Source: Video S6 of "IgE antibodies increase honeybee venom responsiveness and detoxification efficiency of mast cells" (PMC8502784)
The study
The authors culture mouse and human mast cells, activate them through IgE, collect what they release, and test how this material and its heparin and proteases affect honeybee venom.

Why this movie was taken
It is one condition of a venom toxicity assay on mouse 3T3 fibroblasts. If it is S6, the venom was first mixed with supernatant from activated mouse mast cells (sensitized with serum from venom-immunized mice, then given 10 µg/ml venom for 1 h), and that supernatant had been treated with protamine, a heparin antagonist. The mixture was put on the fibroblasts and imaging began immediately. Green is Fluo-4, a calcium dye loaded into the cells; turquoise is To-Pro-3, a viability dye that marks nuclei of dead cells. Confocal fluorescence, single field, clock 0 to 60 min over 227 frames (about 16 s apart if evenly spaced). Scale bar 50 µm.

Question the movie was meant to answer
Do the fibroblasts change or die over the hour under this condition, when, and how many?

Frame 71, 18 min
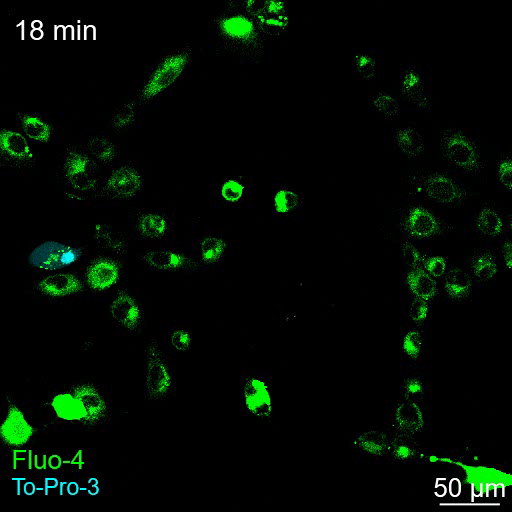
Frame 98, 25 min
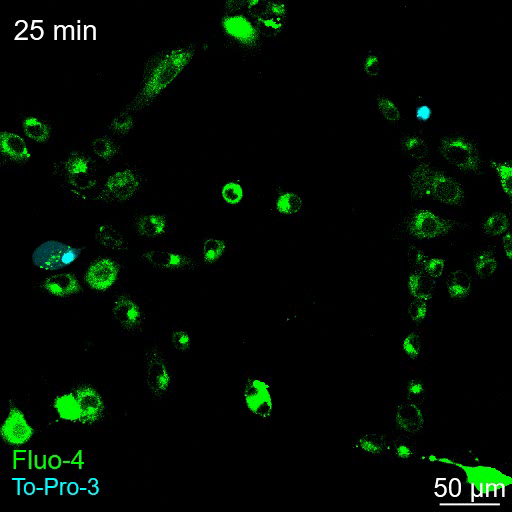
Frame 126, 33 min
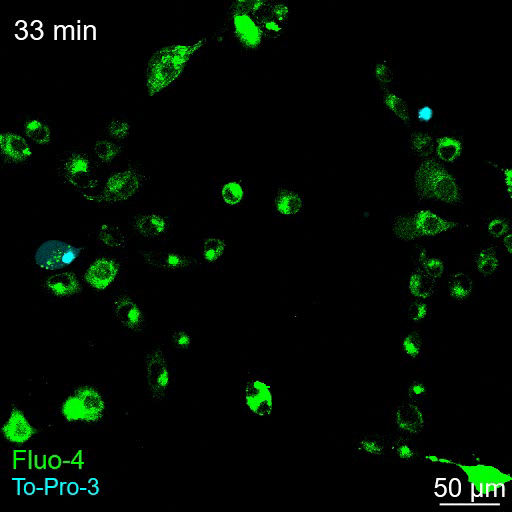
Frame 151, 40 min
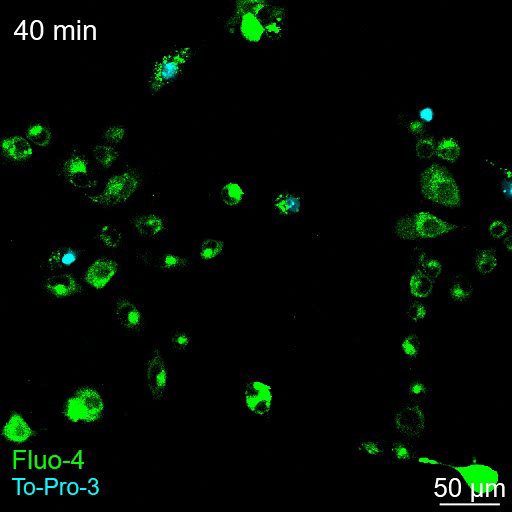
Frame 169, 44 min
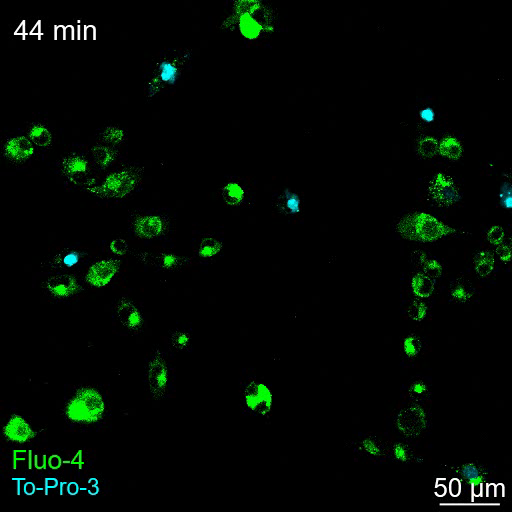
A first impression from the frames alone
A cell dead by To-Pro-3 keeps a smooth, rounded cytoplasmic envelope for about 30 min, then empties in a few minutes. Seen: the To-Pro-3-filled cytoplasm changes from elongated to a smooth, balloon-like outline by about 25-30 min. Between about frames 130 and 151 the cytoplasmic stain disappears and most Fluo-4 puncta fade, while the nucleus stays stained. Inference: small dyes crossed the membrane long before large contents (RNA, proteins) escaped. This would be a two-step death, with colloid-osmotic swelling followed by gross rupture, possibly an active rupture step such as NINJ1. The notes favour RNA loss but do not connect it to the rounding or to the simultaneous loss of puncta. Only one cell shows it.

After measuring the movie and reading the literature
Some venom-killed cells empty in two steps
In a few fibroblasts dying from bee venom, a small dye first filled the cell body and later the stain left it suddenly while the nucleus stayed stained; the gap was about 28 minutes in one cell, 6 to 8 minutes in two others and under a minute in a fourth.

What is not tested comes first. These movies hold no cytosolic protein, RNA dye, LDH, z-stack or NINJ1 test, so cause and mechanism are inference.

The first fibroblast to die does what the reader saw. Soluble green fades within about three minutes, To-Pro-3 fills nucleus and cell body, and the body draws into a smooth rounded outline. About 28 minutes later, at frame 131, the cytoplasmic stain breaks and decays with a 2.5 min time constant, while the nucleus stays stained. Field sharpness, a neighbour and the nucleus are steady, so a focus shift of the field is unlikely; vertical deflation of the cell cannot be excluded.

Three parts of the first account fail or shrink. The cell rounds, but its projected area falls about 10%, so swelling is not shown. Puncta are not lost simultaneously: most went early, and the rest reach half about 4 min after the stain does. And it is not a single case, although the half-hour delay is: 1 of 16 nuclei detected in the main movie.

The repeats matter more for their differences. A second main-movie cell fills in frames 193-195 and is largely empty by 197, without rounding. In sm12, one cell rounds, enlarges by about 30% and empties from frame 37; its neighbour breaks at about 42 but keeps half its stain. In sm9 a filled envelope never releases. That gives 3 complete cells and 1 partial in two movies, with gaps from about half a minute to 28 min. Most other dead cells inspected in the main movie show no filled envelope, and the detoxified-venom control shows none. Swelling or long rounding is therefore not needed for emptying.

The field is the bottom row of Figure 6A, so this is Video S11 (human mast-cell supernatant plus protease inhibitor), not S6. The figure shows the stained body at 15 and 30 min and gone at 45 min, without comment; the paper scores nuclei and mean signal. Figure S4 shows that supernatant alone causes almost no staining, and its venom panels are endpoints only.

Small-dye entry before gross rupture, with ballooning, is established in ferroptosis and other necrosis, where rupture can depend on NINJ1. This is a new case of a known kind, seen in few cells. The practical point is narrow: in some cells here, To-Pro-3 positivity came before the cytoplasm emptied. A cytosolic fluorescent protein with z-stacks would test it.

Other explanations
1. Cell body left the optical section or deflated vertically, about 15%. For: one plane, no z-stack, untestable here; distal tip fades first. Against: nucleus stays sharp, outline nearly unchanged at 23% brightness, neighbours steady, abrupt breaks in three other cells (A, B and the second main cell).
2. RNA digested in place by serum RNase (10% FBS), about 12%. For: stain loss at fixed outline. Against: break after 28 steady minutes, and emptying in about a frame in the second main cell, are fast for digestion alone. It could follow a permeability step. Not tested.
3. Dye redistribution to the nucleus, about 3%. For: nuclear signal rises at the break (82 to 97 main; 170 to 243 A). Against: nucleus already bright for 20 min in the main cell.
4. Dye-driven rupture: low; described for trypan blue, not propidium iodide.
5. Field focus, bleaching or splice: under 3%.
6. One-step direct lysis by venom: fits the majority of dead cells, where no filled envelope is seen, and nearly fits the second main cell; does not fit the 28 min cell.

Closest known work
Nearest: PMC10987646 (passages read): ferroptotic macrophages balloon and then lose the balloon at rupture; Ninj1-/- cells keep it; small dyes (PI, DRAQ7) can enter before lysis. Same: dye-permeable ballooned cell, later collapse. Differs: trigger, genetic proof, LDH measured. 
PMC10657445 (passages read): in mouse embryonic fibroblasts NINJ1 loss cuts LDH release but not Sytox Green entry in secondary necrosis; hypotonic swelling triggers NINJ1 oligomerization. Same: small and large leak are separable in fibroblasts. Differs: population assays, other triggers.
PMC6980413 (passages read): dead Jurkat cells expand and rupture with trypan blue by water influx, not with propidium iodide.
PMC5571175 (search abstract only): melittin changes red-cell shape and leaks haemoglobin.
Left as new: only that the sequence can be seen in single venom-treated 3T3 cells, with a gap varying from about 0.5 to 28 min in four cells. No such report in two venom/melittin searches, a limited search.

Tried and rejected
Fixed-threshold outline gave a false size jump as stain brightened; replaced by half-maximum outline. Plain exponential from frame 128 fitted poorly; replaced by a break-point fit. First sm12 fits used a sliding baseline and were wrong; redone. Automatic envelope count found the known cell, plus 1 more in main (confirmed by eye), 24 hits in sm12, 8 in sm9, 14 in sm6, 2 in sm10, 0 in sm7; it counts nuclei passing through dim brightness and shares crowded regions between nuclei, so these are not used as counts of the event. Only inspected cells are counted. sm12 left-hand cells rejected: stained from frame 1, no rounding, slow fade. sm9 lower cell loses signal after frame 125 but is mixed with moving neighbours, so not counted.

